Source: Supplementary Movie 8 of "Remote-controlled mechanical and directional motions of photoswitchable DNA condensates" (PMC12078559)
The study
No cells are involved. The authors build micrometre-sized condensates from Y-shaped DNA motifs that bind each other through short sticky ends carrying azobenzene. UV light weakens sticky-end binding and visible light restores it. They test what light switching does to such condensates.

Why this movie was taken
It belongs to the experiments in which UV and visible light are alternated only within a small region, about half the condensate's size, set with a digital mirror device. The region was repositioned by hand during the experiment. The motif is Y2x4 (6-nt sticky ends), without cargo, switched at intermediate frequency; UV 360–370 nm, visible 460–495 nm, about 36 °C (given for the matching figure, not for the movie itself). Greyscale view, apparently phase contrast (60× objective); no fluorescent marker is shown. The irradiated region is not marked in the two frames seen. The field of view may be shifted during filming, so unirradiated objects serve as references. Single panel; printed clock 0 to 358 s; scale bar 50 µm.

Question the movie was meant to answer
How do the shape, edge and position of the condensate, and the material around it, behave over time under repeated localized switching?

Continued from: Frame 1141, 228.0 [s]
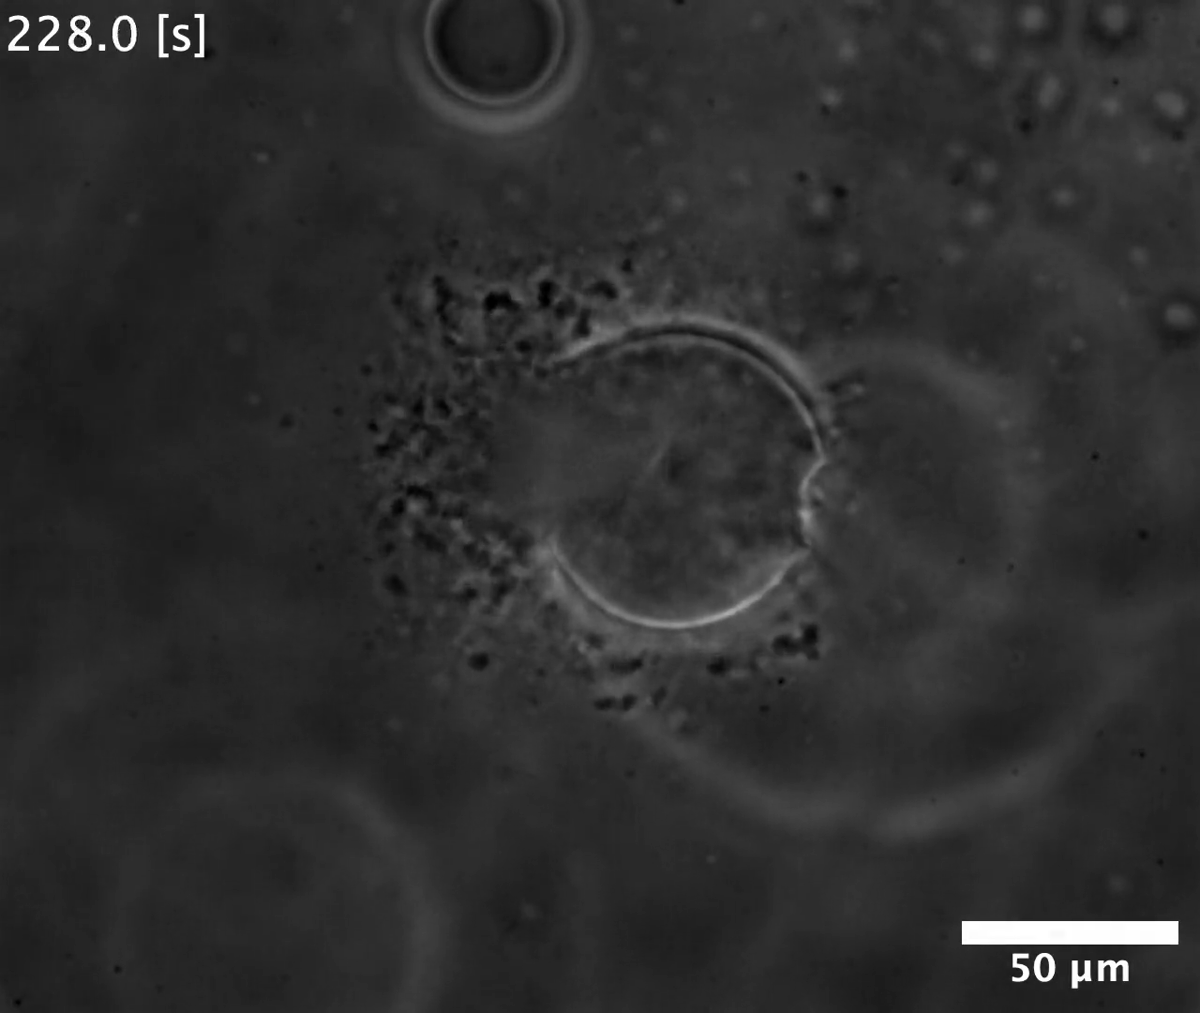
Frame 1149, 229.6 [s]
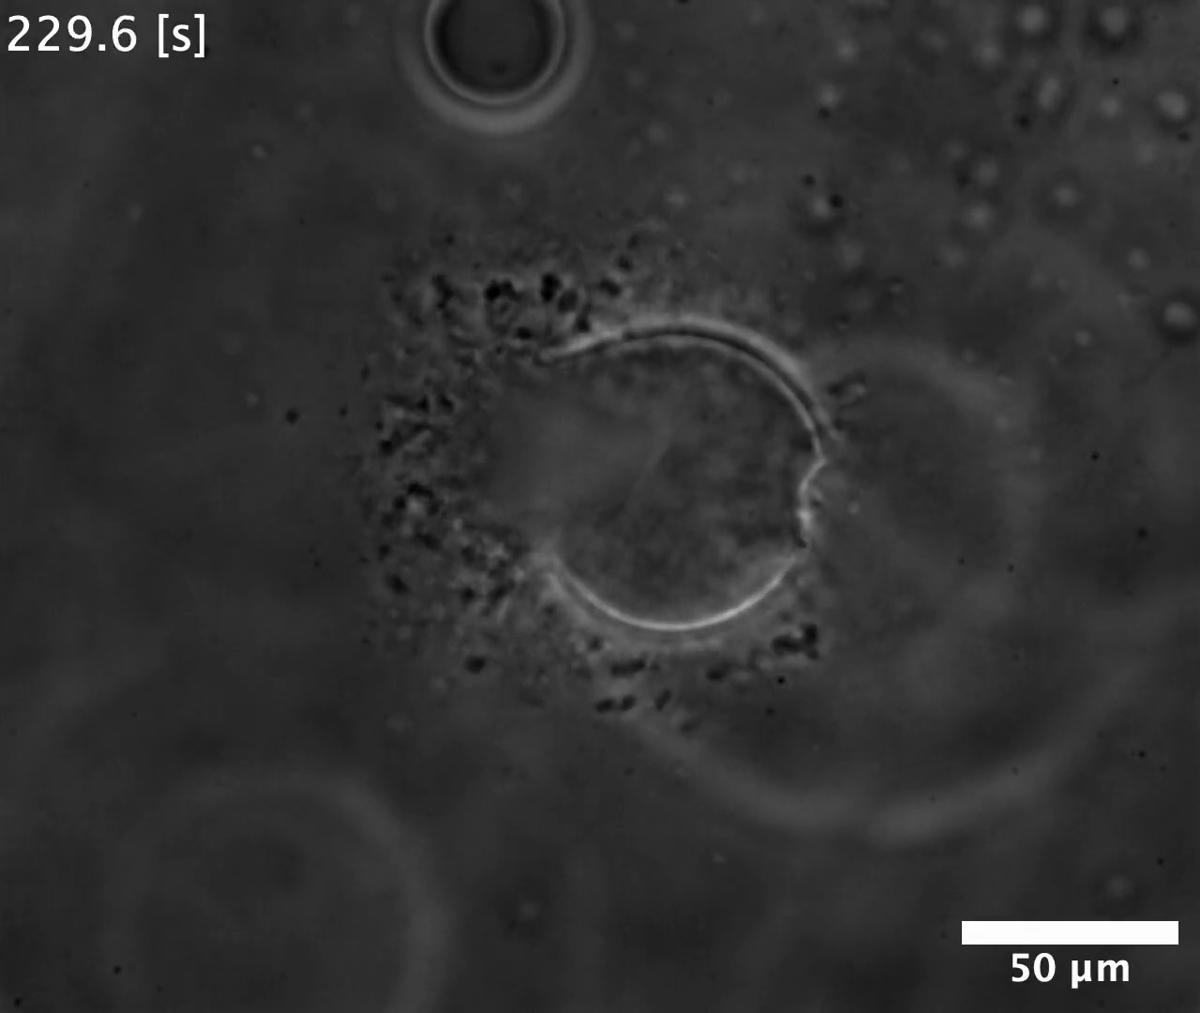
The condensate continues the loosening that had begun by 228.0 s, without taking another step. The mouth widens only slightly, from roughly 43 to 46 µm, mainly because the sharp contour of one broken end blurs and recedes, as sticky-end pairing there probably continues to fail. The streak leading to the deep point inside also grows fainter, and some fine grains lining the mouth thin out, consistent with inward tension or flow easing and small aggregates redissolving. The coarser grains persist.

The far rim and its dent stay in place against the neighbouring droplet to within about 1 µm, so this early opening causes neither measurable slip nor recovery of the buckled wall. That fits a wall that relaxes more slowly than the flank loosens, though 1.6 s is a short test.

The blackout at 228.4 s is blocked viewing light: the same body and debris reappear by 229.2 s, nearly unchanged.

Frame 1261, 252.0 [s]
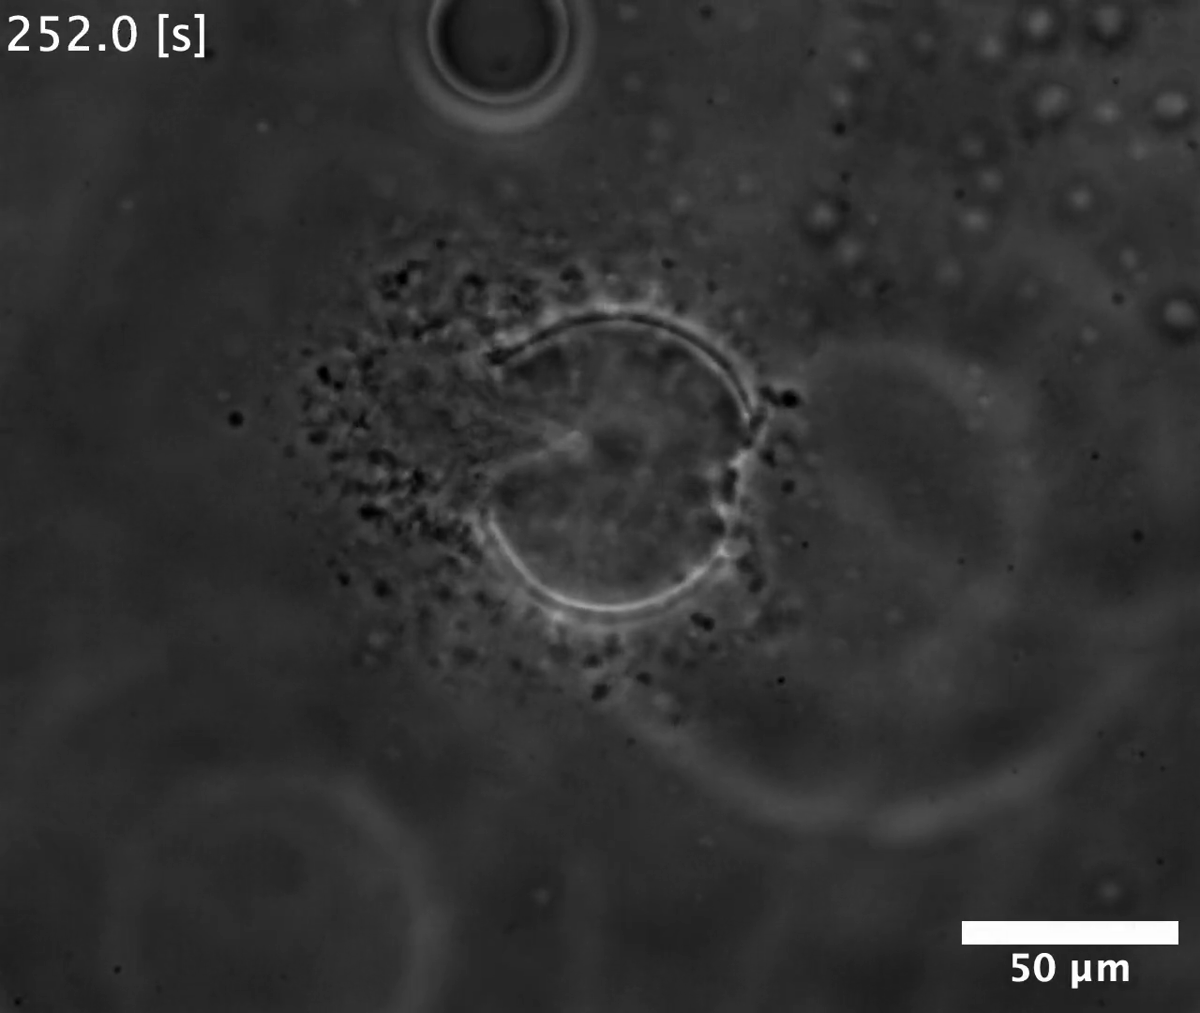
The condensate takes two unusually large forward steps, about 16 µm in total against the neighbouring droplet. The far rim advances nearly 9 µm by 236.8 s as the flank re-pairs, then only 1–2 µm more as the gap reaches about 30 µm. During reopening to about 47 µm it stalls or slips about 1 µm, and the next closure, to roughly 36 µm, adds another 6–7 µm.

A lone particle well ahead of the grains moves forward about 13 µm, mostly during closure, and drifts slightly back as the flank loosens. This strengthens the case that surrounding solution moves with the body, though whether flow drives the advance or results from it is unresolved.

Streaks now meet at a compact bright focus beside a dark spot, which disappears on opening and returns fainter, probably marking strained or uneven network. The rear dent crumples into a beaded, pocketed wall without relaxing, while coarse debris trails outside one shoulder. Length along the travel axis stays near 62 µm, so translation outweighs further shrinkage here.

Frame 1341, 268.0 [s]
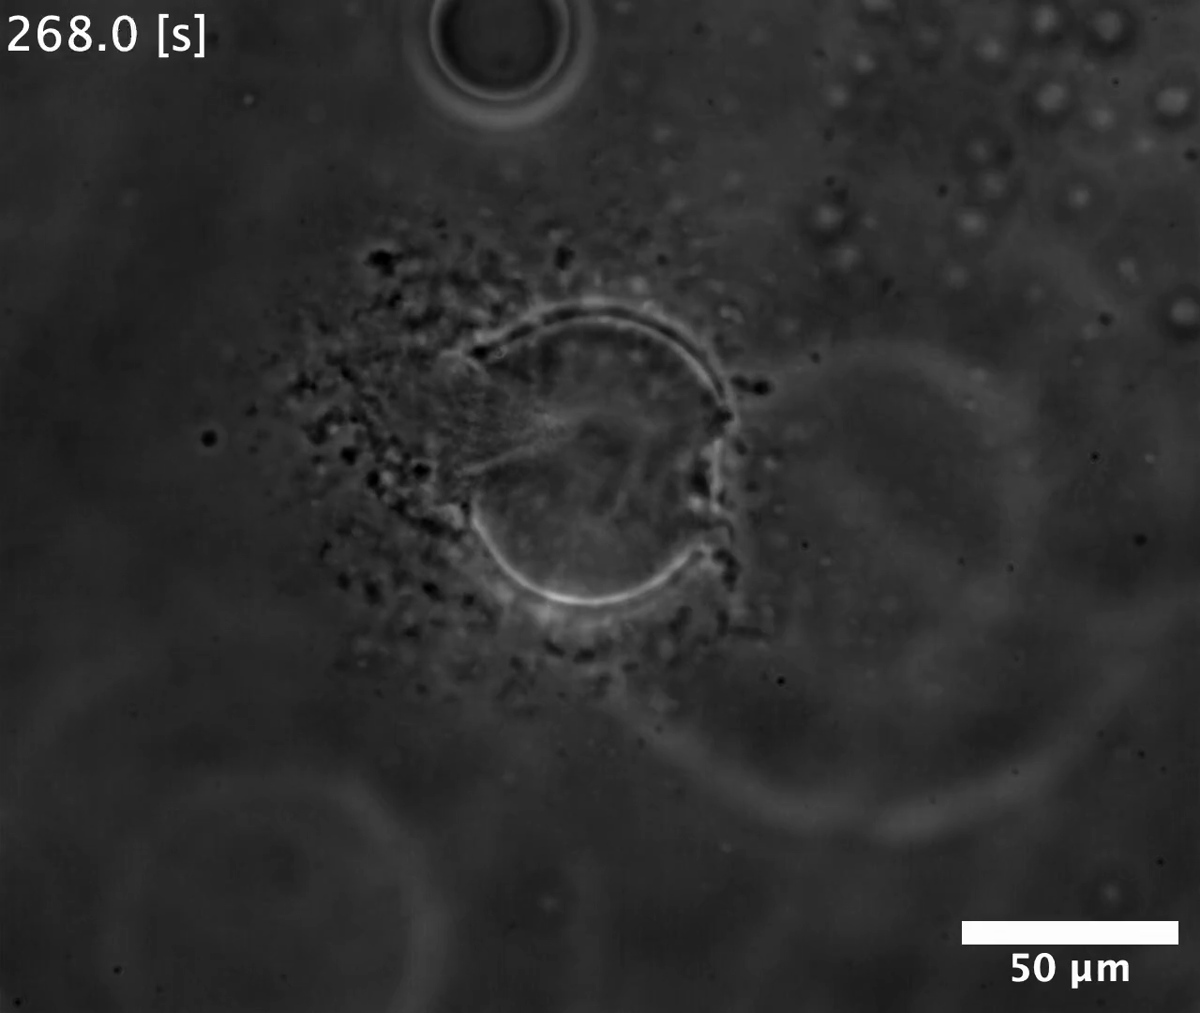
The condensate finishes one re-pairing step, stalls during loosening, then starts another, gaining about 6 µm in total against the neighbouring droplet. The far rim gains 1–2 µm by 254.4 s with the gap near 35 µm, and little more by 257.2 s. After a blackout of the viewing light, the gap is about 48 µm at 262.8 s with no clear slip. As it narrows again to about 36 µm, the rim advances another 3–4 µm.

The bright focus peaks at 254.4 s and fades by 257.2 s, before the gap visibly widens, so internal tension or flow probably relaxes before the edge lets go. Streaks return with closure, without an equally sharp focus.

The lone particle ahead drifts back about 2 µm during opening, then forward about 6 µm: local solution moves back and forth while the body keeps its steps. At the rear, the beaded wall flattens inward, leaving one shoulder as a ragged spur. Dark specks at the other shoulder travel with the body, probably tethered by DNA.

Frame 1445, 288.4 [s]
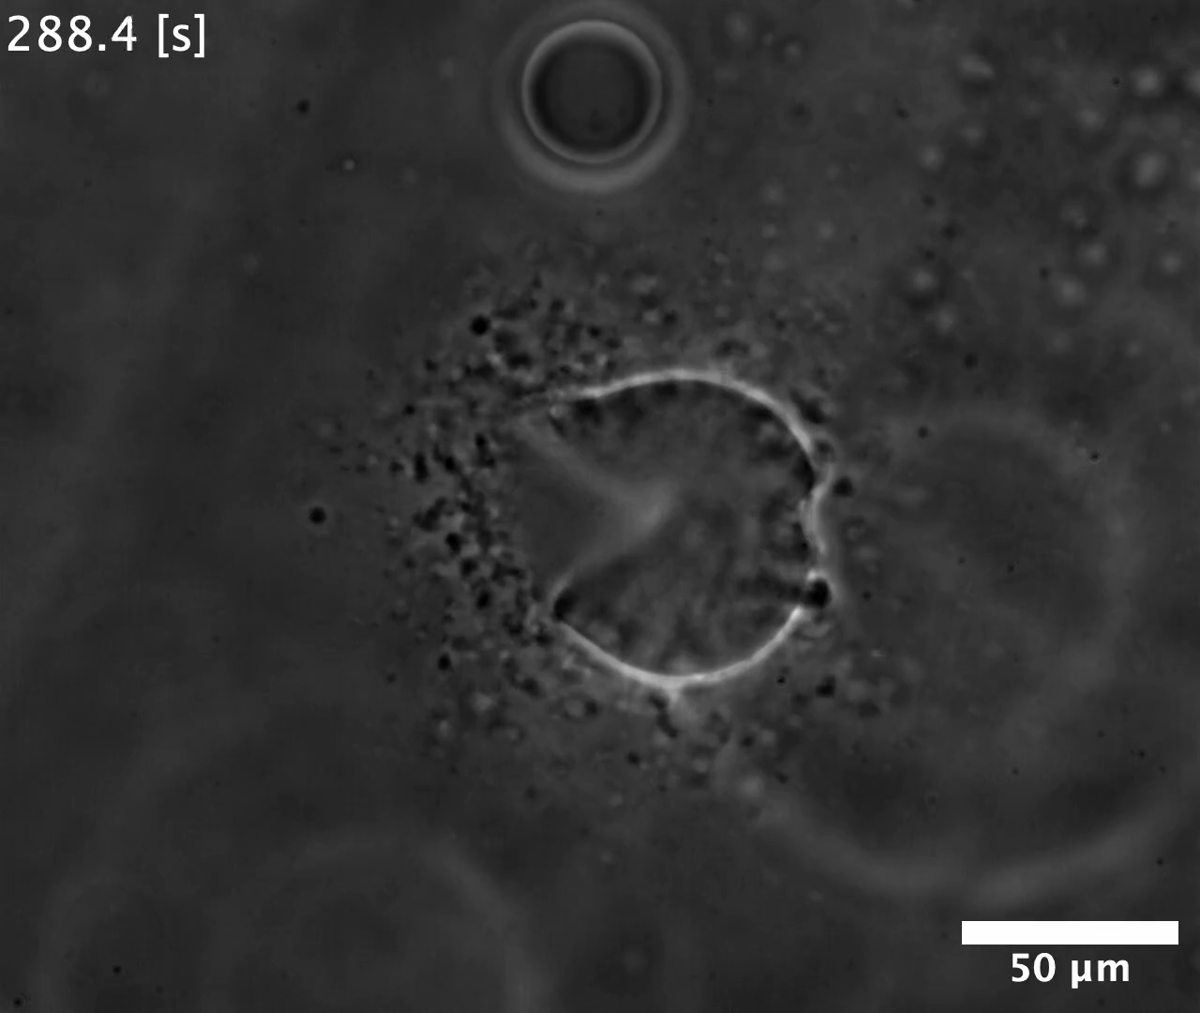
The condensate stays loosened for longer than in recent cycles and makes no forward step. Its mouth holds near 37 µm to 271.2 s, widens to about 46 µm by 278.4 s and reaches roughly 50 µm at 288.4 s without re-pairing. A faint, even brightening at 271.2 s probably marks UV, but none of the bright, mouth-centred flashes that preceded earlier closures appears, so visible light was probably withheld and the sticky ends had no cue to re-pair. The far rim slips back about 2 µm as the mouth starts to open and then hardly moves, while the lone particle ahead drifts back about 4 µm, so backflow carries the body only a little.

The loosening now reaches deep. Streaks disappear, mouth grains clear, and a smooth wedge extends about 25 µm inward, probably dissolved or very weakly linked DNA. A bright haze follows its inner edge without any flash of the field or later closure, so this one is probably an optical boundary rather than switching light.

The beaded rear wall becomes a smoother, dimpled contour and the body widens by 2–3 µm, consistent with released tension and reannealing. A focus change, suggested by the neighbouring droplet's altered rings, may contribute.

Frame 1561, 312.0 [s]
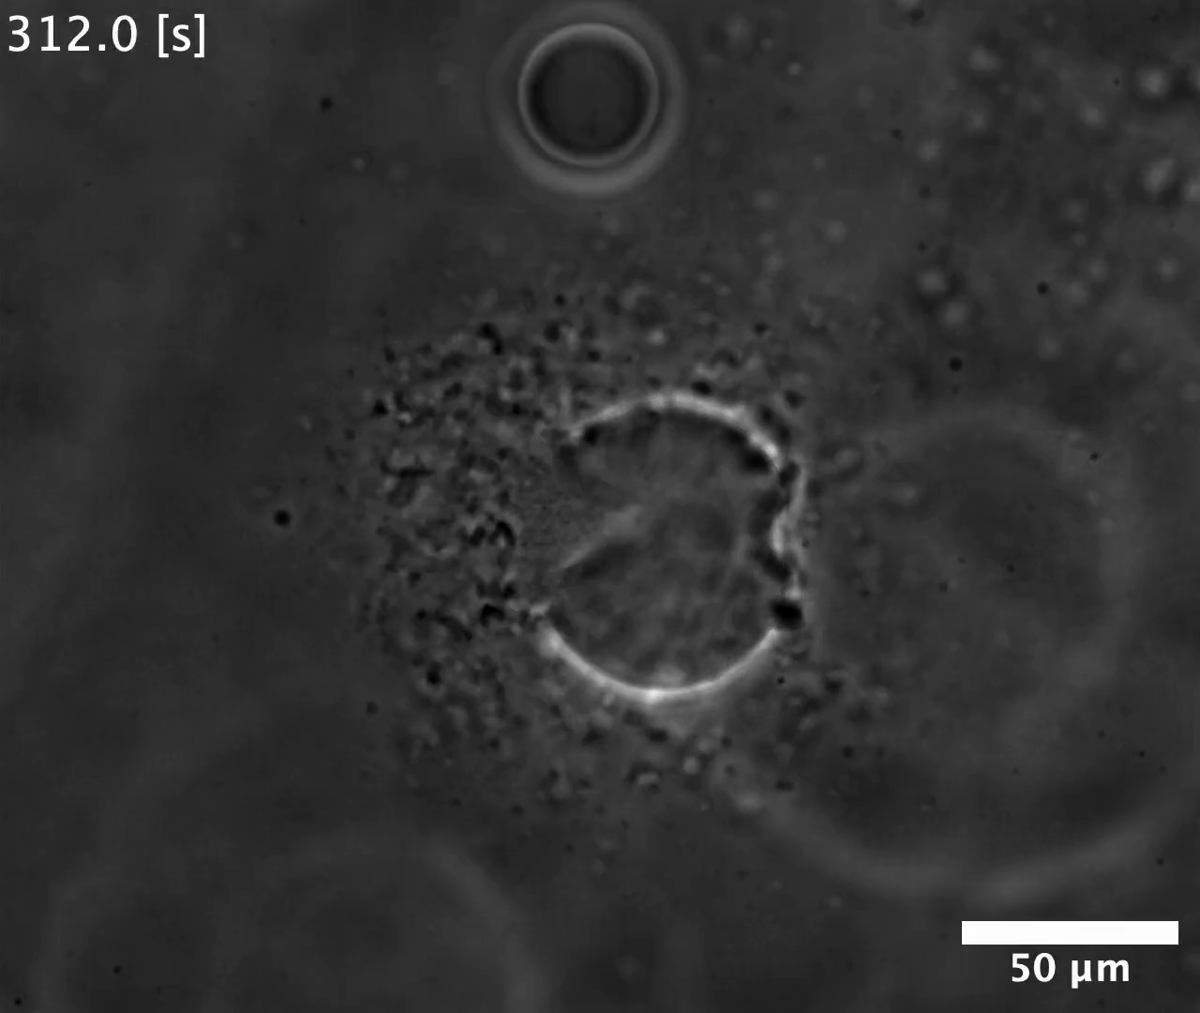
The condensate resumes switching-linked motion, gaining about 5 µm toward its mouth and drifting about 4 µm away from the neighbouring droplet. After bright flashes centred on the mouth at 291.6 and 295.8 s, probably visible light, the mouth narrows from about 47 to 30 µm by 300.4 s and the rear shoulder moves about 7 µm forward by 303 s. A faint, even brightening at 303.6 s probably marks UV: fine specks vanish from the mouth within about 2 s, and the shoulder slips back about 5 µm as the mouth reopens to roughly 50 µm at 308.4 s. Another flash at 309.6 s starts re-pairing, which regains about 4 µm. The lone particle ahead reverses in step, so fluid and body move together here.

At 292.8–300.4 s a sharp edge outlines the deep wedge while fine specks fill it. DNA there had probably dissolved, so the remaining network forms a new boundary around the cleft while released motifs recondense inside. By 308.4 s grains clear up to a nearly straight limit, probably the UV region's edge.

The rear wall folds during closure, partly flattens on opening and folds again, so this buckling is partly reversible, as pulsed inward tension would produce. The body also narrows by about 3 µm, consistent with further DNA loss.

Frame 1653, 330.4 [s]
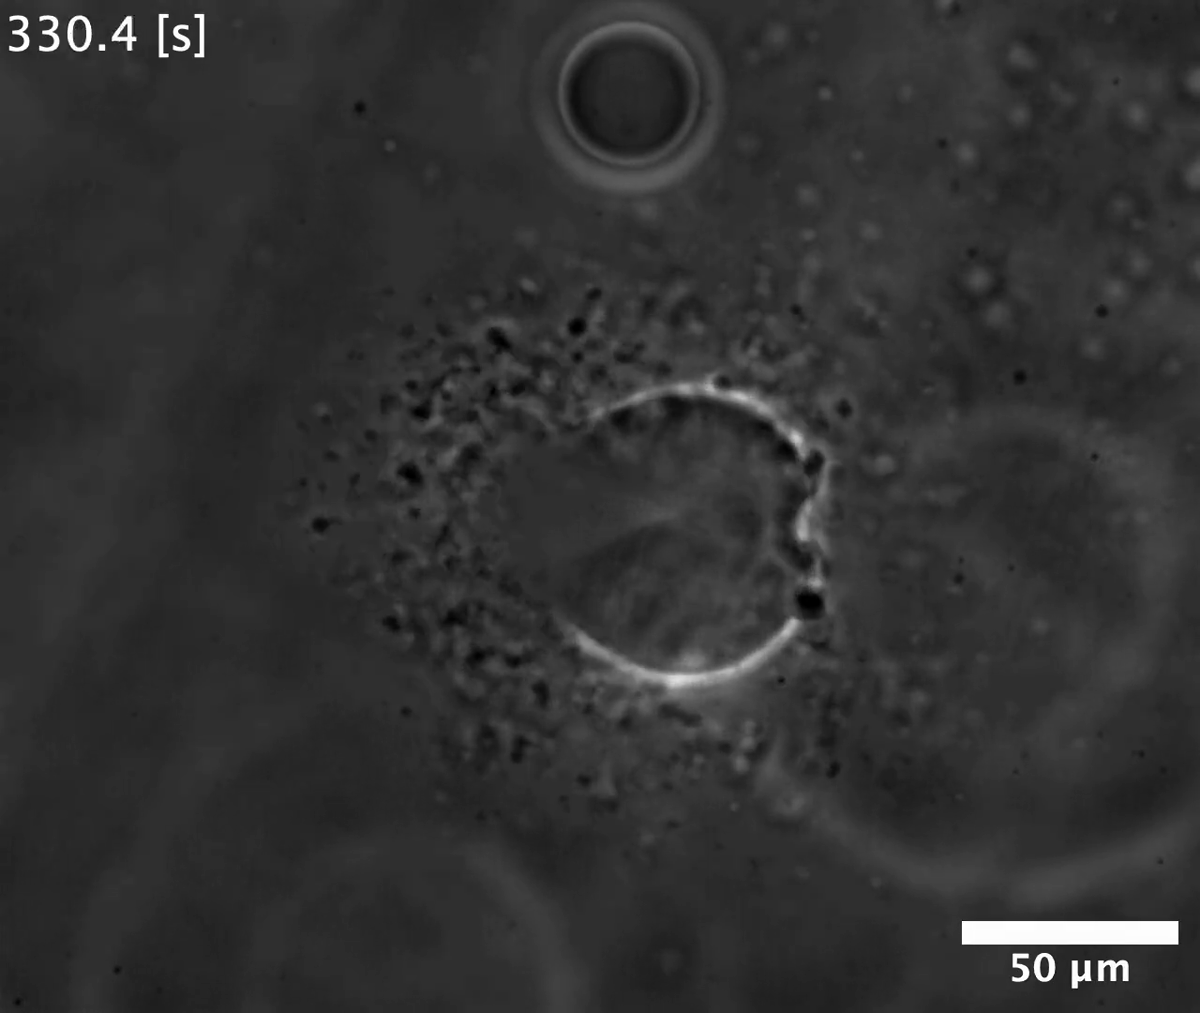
The condensate advances through one long re-pairing phase, then loses about half the gain when its flank loosens. Against the neighbouring droplet, the rear shoulder moves about 10 µm forward by about 327 s as the mouth narrows from roughly 42 to 30 µm, then slips back 5–6 µm within 3 s as it reopens to about 47 µm. The slip starts with a faint, even brightening at 327.6 s that probably marks UV. The lone particle ahead reverses similarly, so returning fluid or recoil of the strained network may cause the slip.

The haze at 314.8 s comes early in the narrowing, again fitting visible light. Fine specks fill the cleft until about 326 s, then vanish once the flank loosens. By 330.4 s a smooth clearing joins the cleft to solution beyond the rim, probably redissolved DNA, while coarser aggregates survive around it.

The rear wall straightens during closure and crumples on reopening, so the earlier link between folding and closure does not hold generally. Sustained tension may stretch the wall between its shoulders, and release lets it fold. Body width stays near 69 µm, showing little further loss.

